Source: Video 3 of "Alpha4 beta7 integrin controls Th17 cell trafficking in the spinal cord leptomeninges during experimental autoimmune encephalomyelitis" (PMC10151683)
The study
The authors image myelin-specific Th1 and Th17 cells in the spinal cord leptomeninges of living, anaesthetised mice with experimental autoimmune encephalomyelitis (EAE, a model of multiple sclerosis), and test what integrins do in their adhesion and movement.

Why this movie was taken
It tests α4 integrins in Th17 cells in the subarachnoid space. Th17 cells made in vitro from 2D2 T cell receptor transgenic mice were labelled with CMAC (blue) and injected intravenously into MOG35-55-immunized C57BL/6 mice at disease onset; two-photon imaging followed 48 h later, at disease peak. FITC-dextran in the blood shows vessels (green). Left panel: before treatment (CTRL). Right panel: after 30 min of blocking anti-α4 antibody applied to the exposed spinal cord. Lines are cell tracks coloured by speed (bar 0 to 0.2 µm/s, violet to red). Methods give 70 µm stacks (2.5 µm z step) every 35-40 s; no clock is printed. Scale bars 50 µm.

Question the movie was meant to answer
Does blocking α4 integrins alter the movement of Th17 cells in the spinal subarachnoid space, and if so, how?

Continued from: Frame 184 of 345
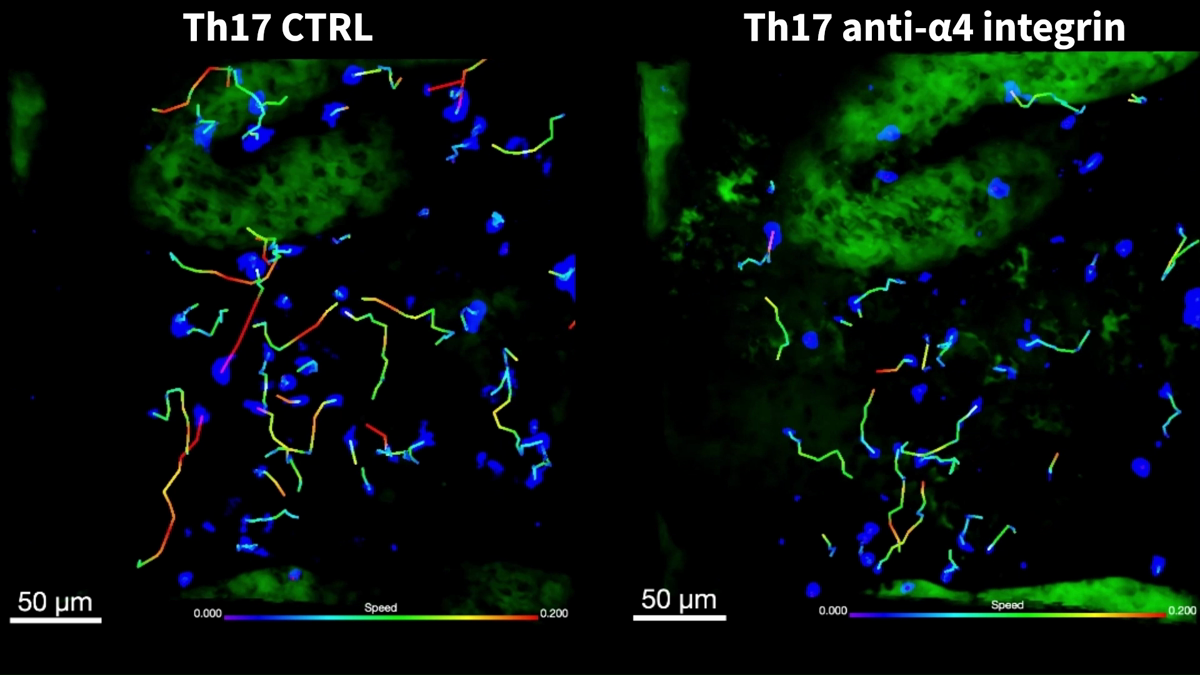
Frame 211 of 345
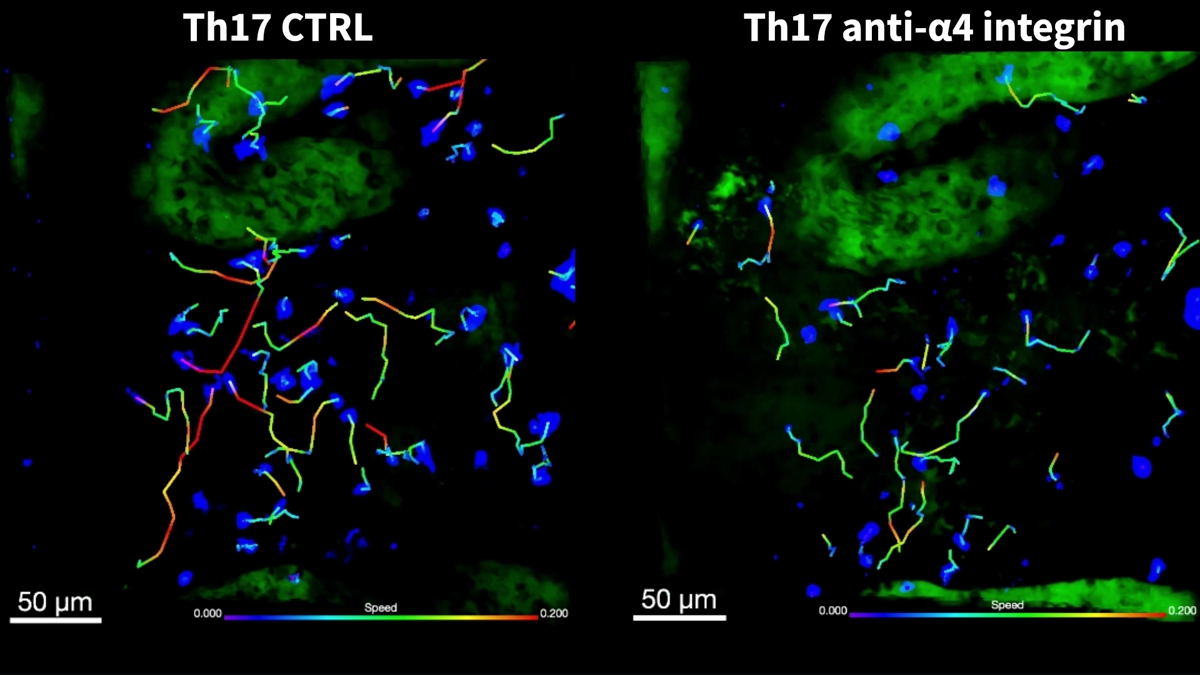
Control Th17 cells are changing direction without losing speed, so turning and pausing are separable parts of their crawling. Over about two imaging intervals, the long runner from the lower vessel margin swings sharply sideways and covers roughly 20 µm, still near the top of the speed scale and elongated along its new heading. The cell probably built a new leading edge on its flank rather than stopping to repolarise. A second cell, previously slower in the central tissue, makes a similarly fast step and ends close to another crawling cell. Whether they meet by chance or share a cue cannot be told. The cell left behind at the margin changes shape but stays put, as if anchored yet active.

With α4 blocked, the cell at the vessel's outer edge advances roughly 15 µm more, so successive steps do occur, and two cells below the vessel extend their paths by about 10-15 µm. The loop cells hold position. The difference therefore looks like shorter or less frequent runs, not arrest.

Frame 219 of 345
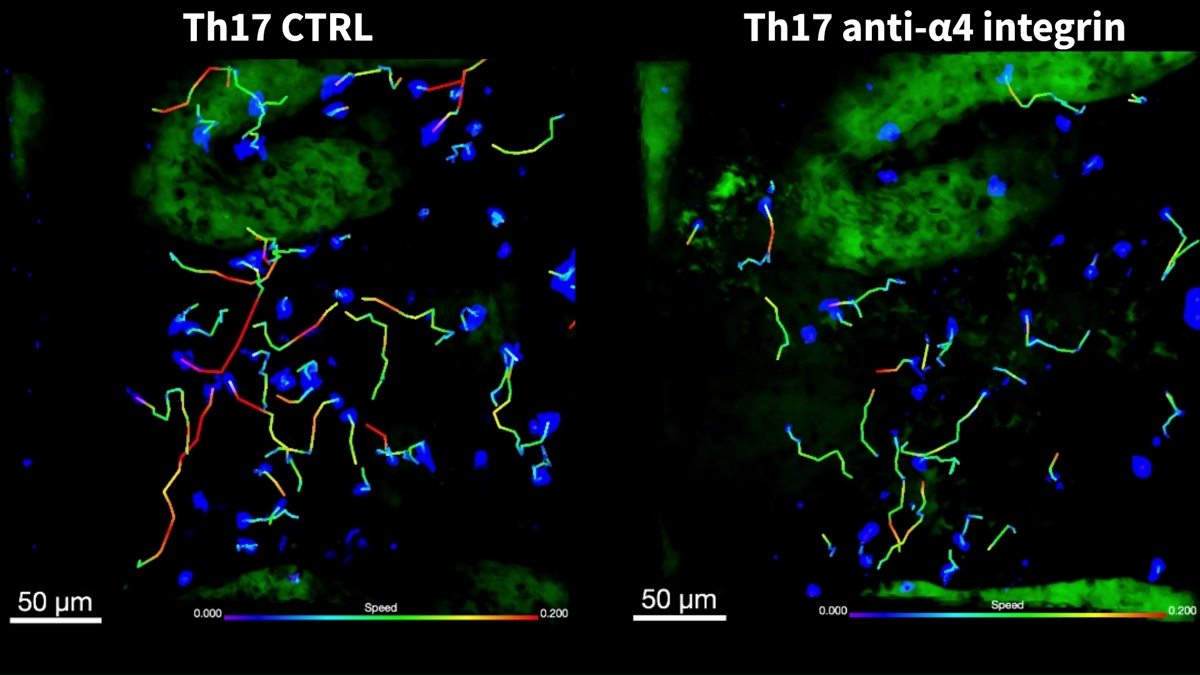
No Th17 cell visibly moves or changes shape in either condition. Cell outlines and track ends all match the previous frame, so this is most likely one imaging time point held on screen, and it says nothing about pausing.

The accumulated paths still show how the two populations explore the tissue. The longest control path runs for over 100 µm with many near-maximal steps, whereas after α4 blockade the longer paths span tens of micrometres, mostly at intermediate speed. This fits α4 helping cells sustain fast crawling, perhaps by gripping VCAM-1 or fibronectin, while other adhesion or integrin-independent traction supports the remaining movement. In both conditions some paths have no cell at either end, so those cells probably left the imaged depth or could no longer be followed. Because fast cells are most easily lost this way, path length alone cannot measure the deficit.

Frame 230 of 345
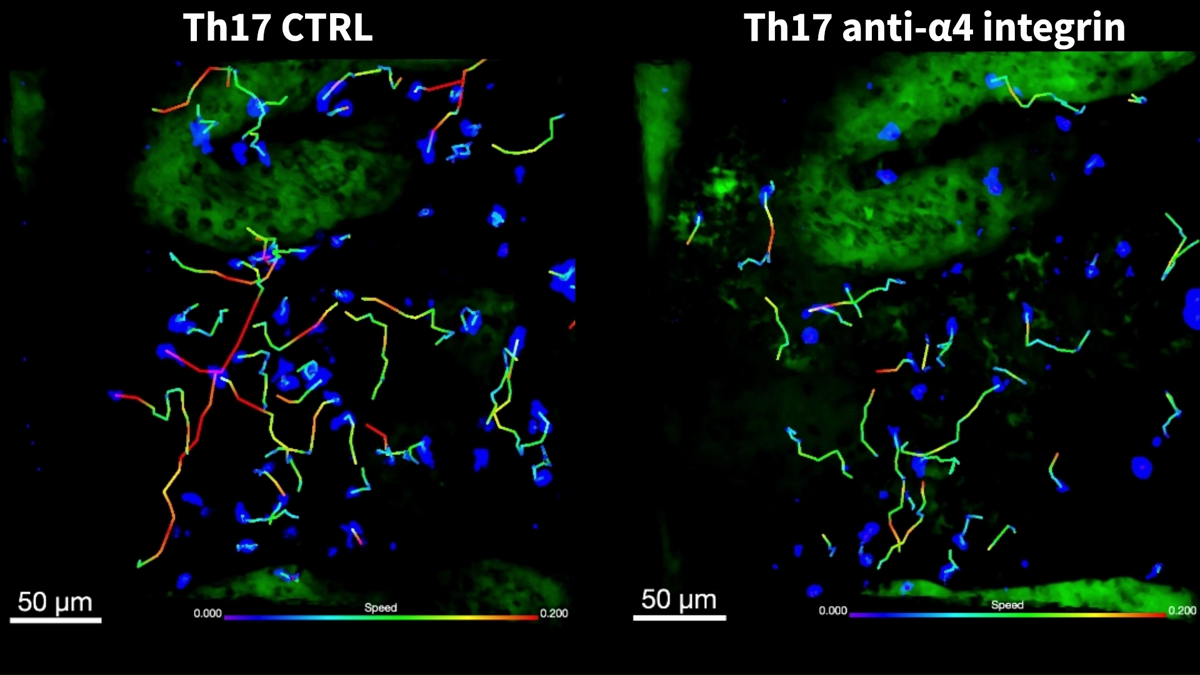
Control Th17 cells carry their runs into another fast step over about one imaging interval, while neighbours start, slow or reshape independently. The long runner advances roughly 9 µm on its new sideways heading, so its turn led into a sustained run. A cell further out, already speeding up, covers slightly more near the top of the speed scale, and a cell low in the tissue begins a short, fast track. At the end of the longest path, another cell moves several micrometres onto the runner's earlier route and touches or overlaps its neighbour. A shared substrate strand or cue could explain this, but neither is labelled, and chance crossing remains possible.

With α4 blocked, one cell just below the main vessel takes a fast step of about 10 µm, and the cell at the vessel's outer edge makes another advance. The loop cells hold position. Fast steps thus survive blockade but involve fewer cells here, supporting reduced frequency over lost capability.

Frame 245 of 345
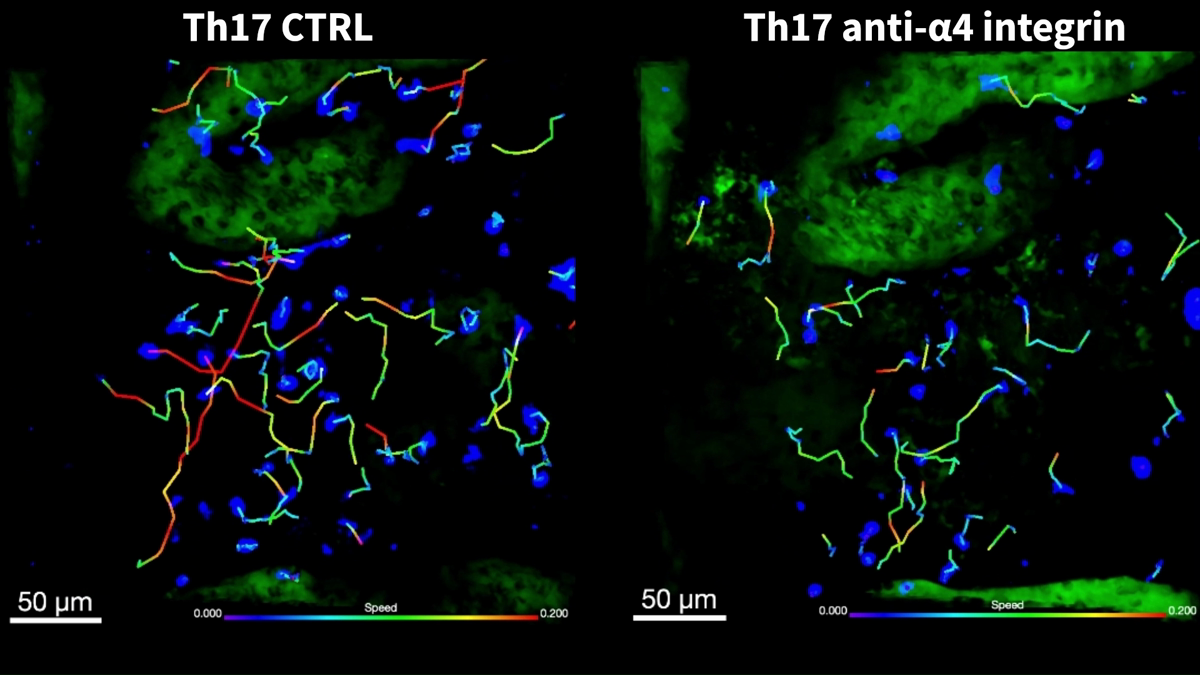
Control Th17 cells are breaking contacts and repolarising within about one imaging interval. The two cells that touched or overlapped on the runner's earlier route now lie apart, displaced in different directions, so that meeting was brief or only a crossing in depth, which weakens the idea of a shared stop signal. The long runner advances roughly 10 µm, a fast cell beyond it fades as its track lengthens, and a cell near the small vessel takes a fast step. Beside the upper vessel, another cell swings its long axis sideways toward the vessel, probably by building a new front. Just outside the lower vessel margin, a thin bridge joins two bodies over about 30 µm: either one cell with its rear still attached, or two touching.

With α4 blocked, one cell in the dextran-marked patch moves nearly 10 µm. The cell that had just stepped quickly below the main vessel now shifts only about 5 µm and comes to lie beside a rounded cell. Most others barely move and the loop cells hold position, again suggesting that α4 loss reduces how many cells step, not whether they can.

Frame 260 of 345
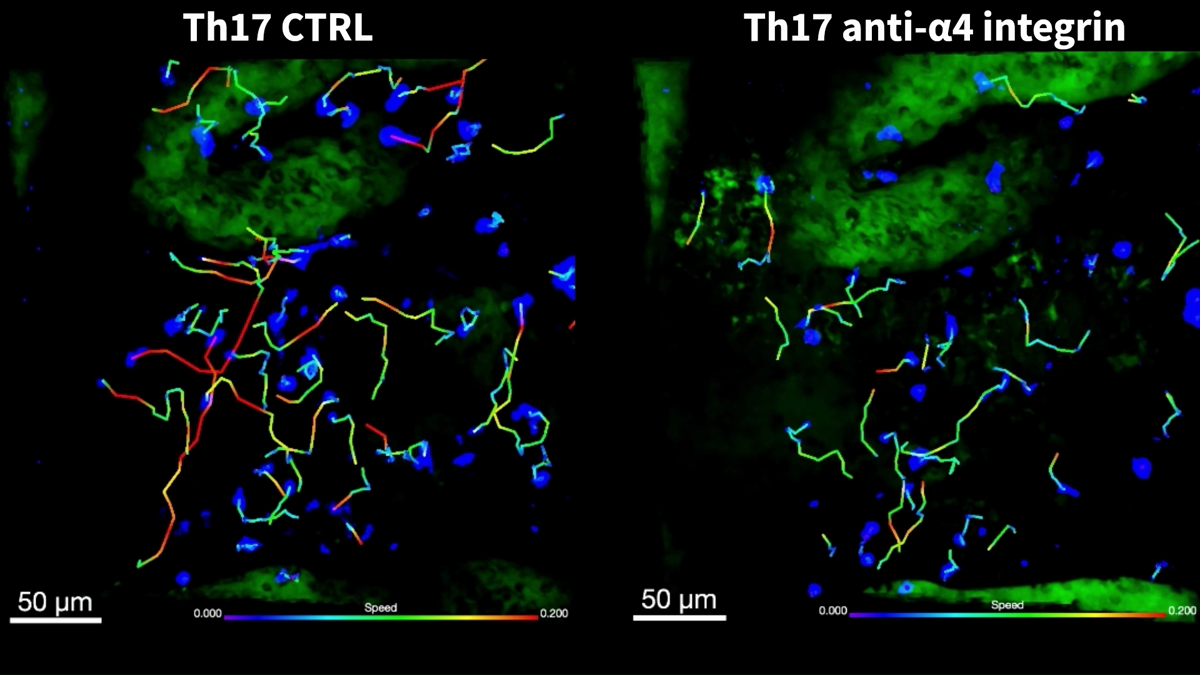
Control Th17 cells turn polarity into travel again over about one imaging interval. The cell beside the upper vessel, which had swung its long axis sideways, now runs roughly 15-20 µm toward the vessel at near-maximal speed, broad in front with a narrowing tail. This supports the earlier reading that it was building a new front. The long runner advances only about 9 µm with a slight bend, while a cell behind it, on its earlier route, makes a fast step of about 12 µm on a different heading. The bridged bodies at the lower vessel margin stay joined, so that contact, or incomplete rear release, lasts longer than the brief crossings.

With α4 blocked, steps are mostly small and the loop cells hold position, one still drawn out. Several bodies dim, including the one in the dextran-marked patch, which nevertheless adds a short step at the end of its track. They may be moving out of depth, but the vessel's appearance also changes, so a small tissue shift could explain this. Dimming is therefore not evidence of detachment.

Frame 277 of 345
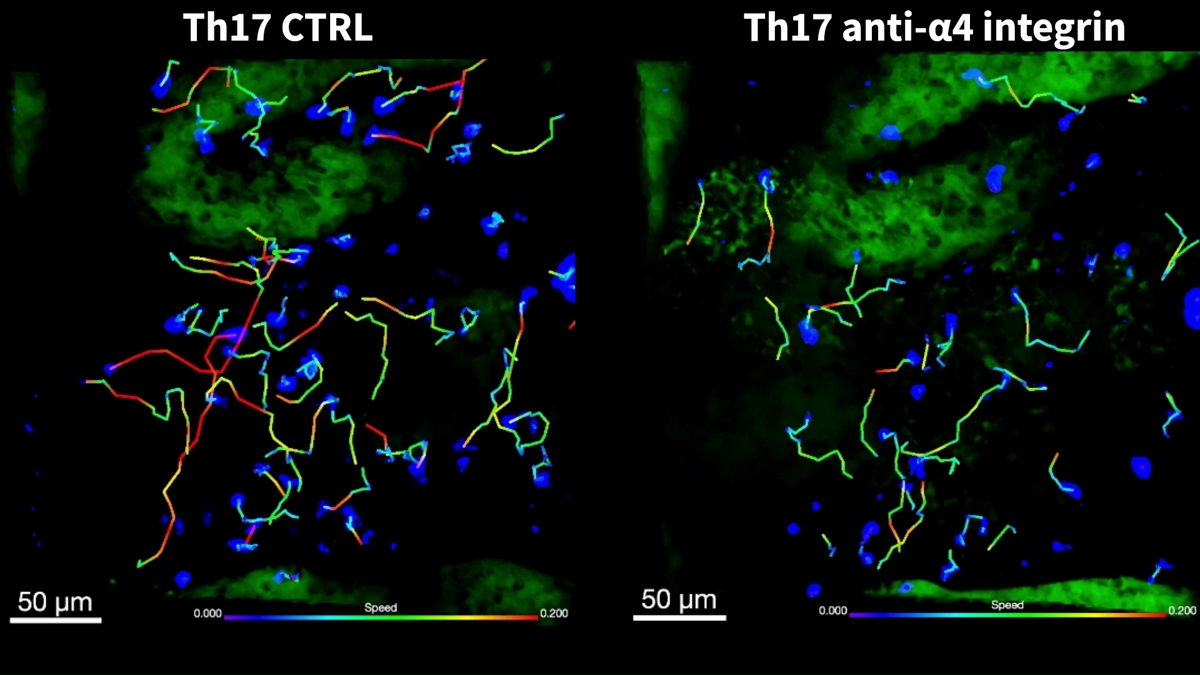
Control Th17 cells are letting go and reorienting as well as running, over about one imaging interval. At the lower vessel margin the bridge has gone, leaving two compact bodies with their own tracks. This favours two cells in contact, one having withdrawn a process, over a single cell with its rear stuck. The cell near the upper vessel advances another 10 µm or so and remains drawn out to about 20 µm with a narrow tail, as when the front outpaces rear release. The long runner speeds up again, covering roughly 13 µm, while the cell behind it swings back sharply at high speed, which argues against one shared directional cue. Low in the tissue, a new near-maximal track starts beside a cell that stays put.

With α4 blocked, one cell steps roughly 10 µm up to the lower vessel margin, but most barely move. The loop cells hold position, one still drawn out. A small body persists at the track end in the dextran-marked patch, so its earlier dimming reflected imaged depth more than detachment.

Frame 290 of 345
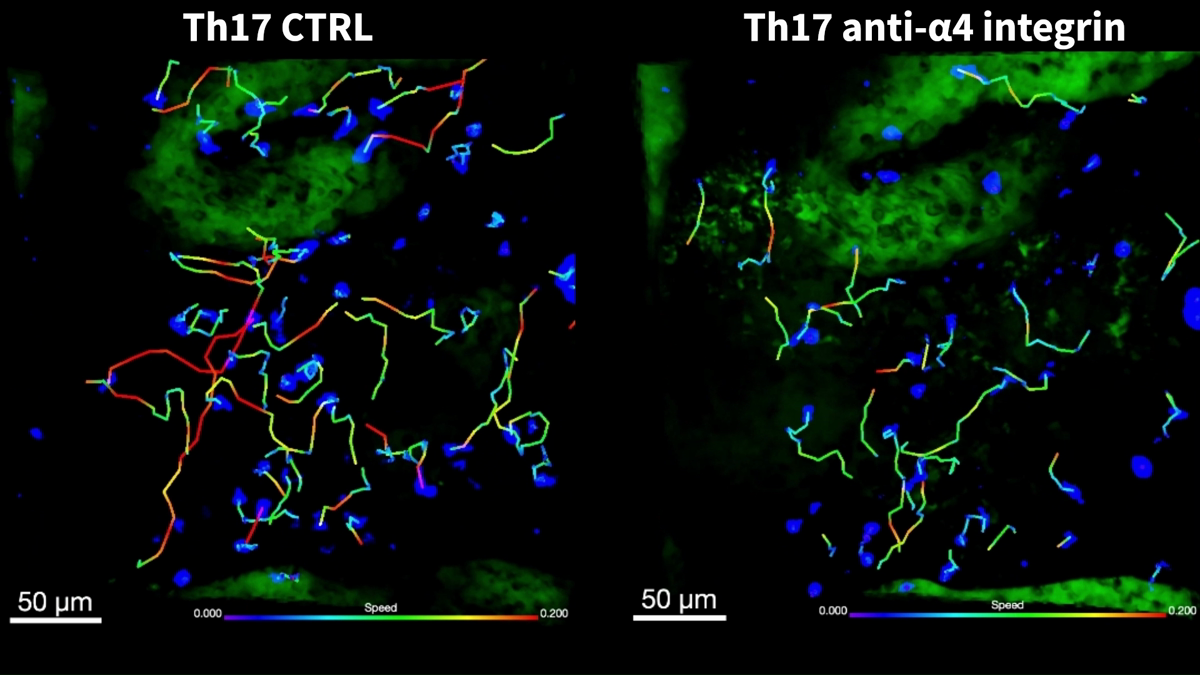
Control Th17 cells reverse, start and slow independently over about one imaging interval. The cell behind the long runner, which had swung back, continues near the top of the speed scale for roughly 10 µm along the earlier route toward the vessel, while the long runner curves and takes a shorter step. Opposite travel along one route suggests a shared crawling substrate, such as a collagen strand, without a fixed direction, though no substrate is labelled. Two cells lower in the tissue make fast steps of about 10-12 µm, one out of a tight, looping path; slow local searching can thus give way abruptly to a run. The long-tailed cell near the upper vessel veers onto the vessel outline, still drawn out.

With α4 blocked, a cell at the large vessel's outer edge crawls about 8 µm along it, and most others barely shift. The loop cells hold position, and the one that was drawn out becomes compact. Its changes in shape without displacement fit retained anchorage with active protrusion, although a small change in imaged depth could contribute.

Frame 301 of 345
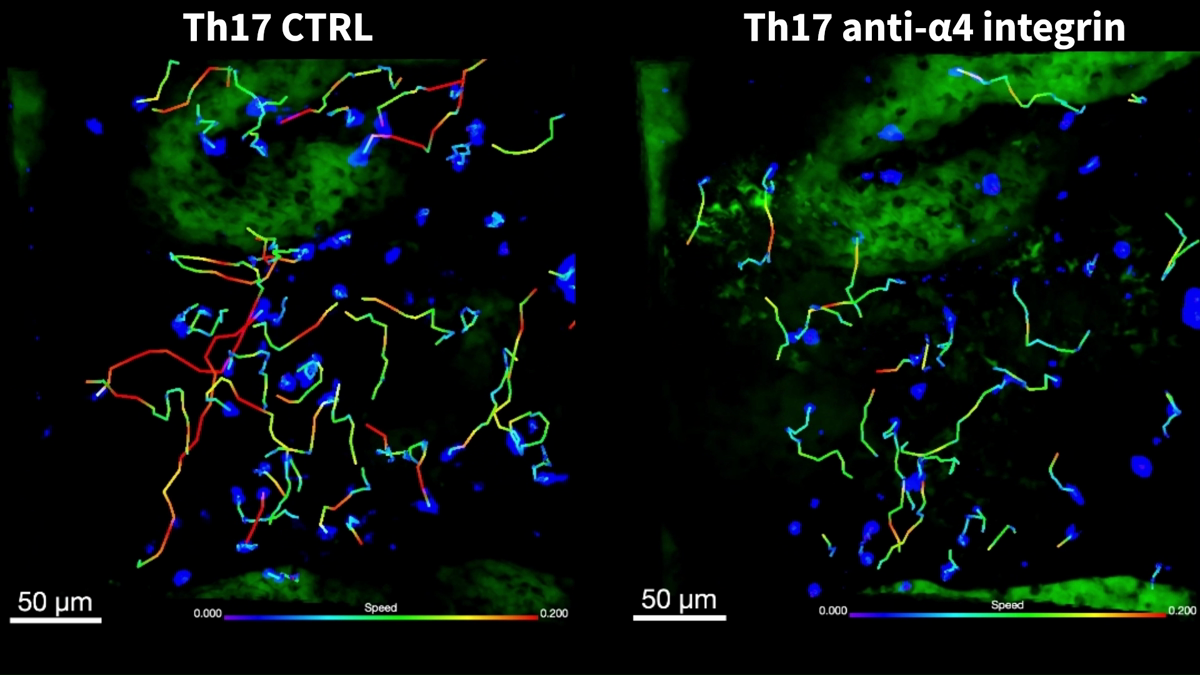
Control Th17 cells switch between sprinting and settling over about one imaging interval. A cell inside the curve of the upper vessel makes a near-maximal step of roughly 17 µm and almost fades, so it probably crawled toward the edge of the imaged depth. The cell that had swung back now slows, travelling about 8 µm and coming up against a more static neighbour. That could be contact-induced braking or simply overlap. The long runner bends onto another heading with a moderate step, while the long-tailed cell near the vessel barely advances as a faster cell closes in to touch it. Low in the tissue, the new runner and the cell that left its loop each add another 8-10 µm. Runs thus start and end at different moments in different cells, as expected if each cell sets its own polarity.

With α4 blocked, the loop cells hold position and most tracks scarcely lengthen. A lower-group cell shifts a few micrometres and becomes more compact, and the body at the track end in the dextran-marked patch brightens, probably returning to depth. Residual motility persists, but sprints remain scarce.

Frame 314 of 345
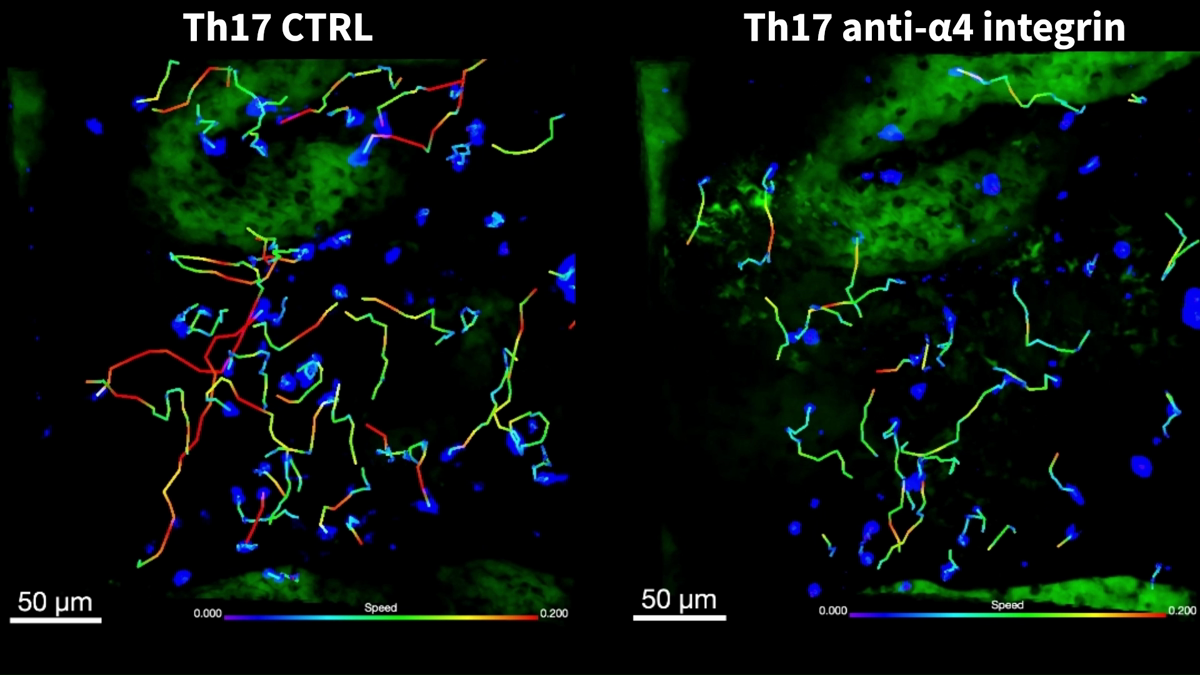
No Th17 cell visibly moves or changes shape in either condition. Cell bodies and track ends match the previous frame, so this is most likely the same imaging time point held on screen, and it says nothing about pausing or arrest.

The accumulated paths still separate two control behaviours. Some cells have made long, near-maximal runs, while others have wound slowly into tight loops, notably in mid-tissue and near the small vessel. The loops fit active local searching, perhaps around antigen-presenting cells, which are not labelled. With α4 blocked, tight loops and long sprints both look rarer. Shorter, bent paths lie among rounded cells that mostly have no track, including those at the vessel loop. α4 may therefore support crawling in general, local searching included, and not only fast runs. However, a missing track does not prove that a cell stayed still, because the tracking criteria are unknown.

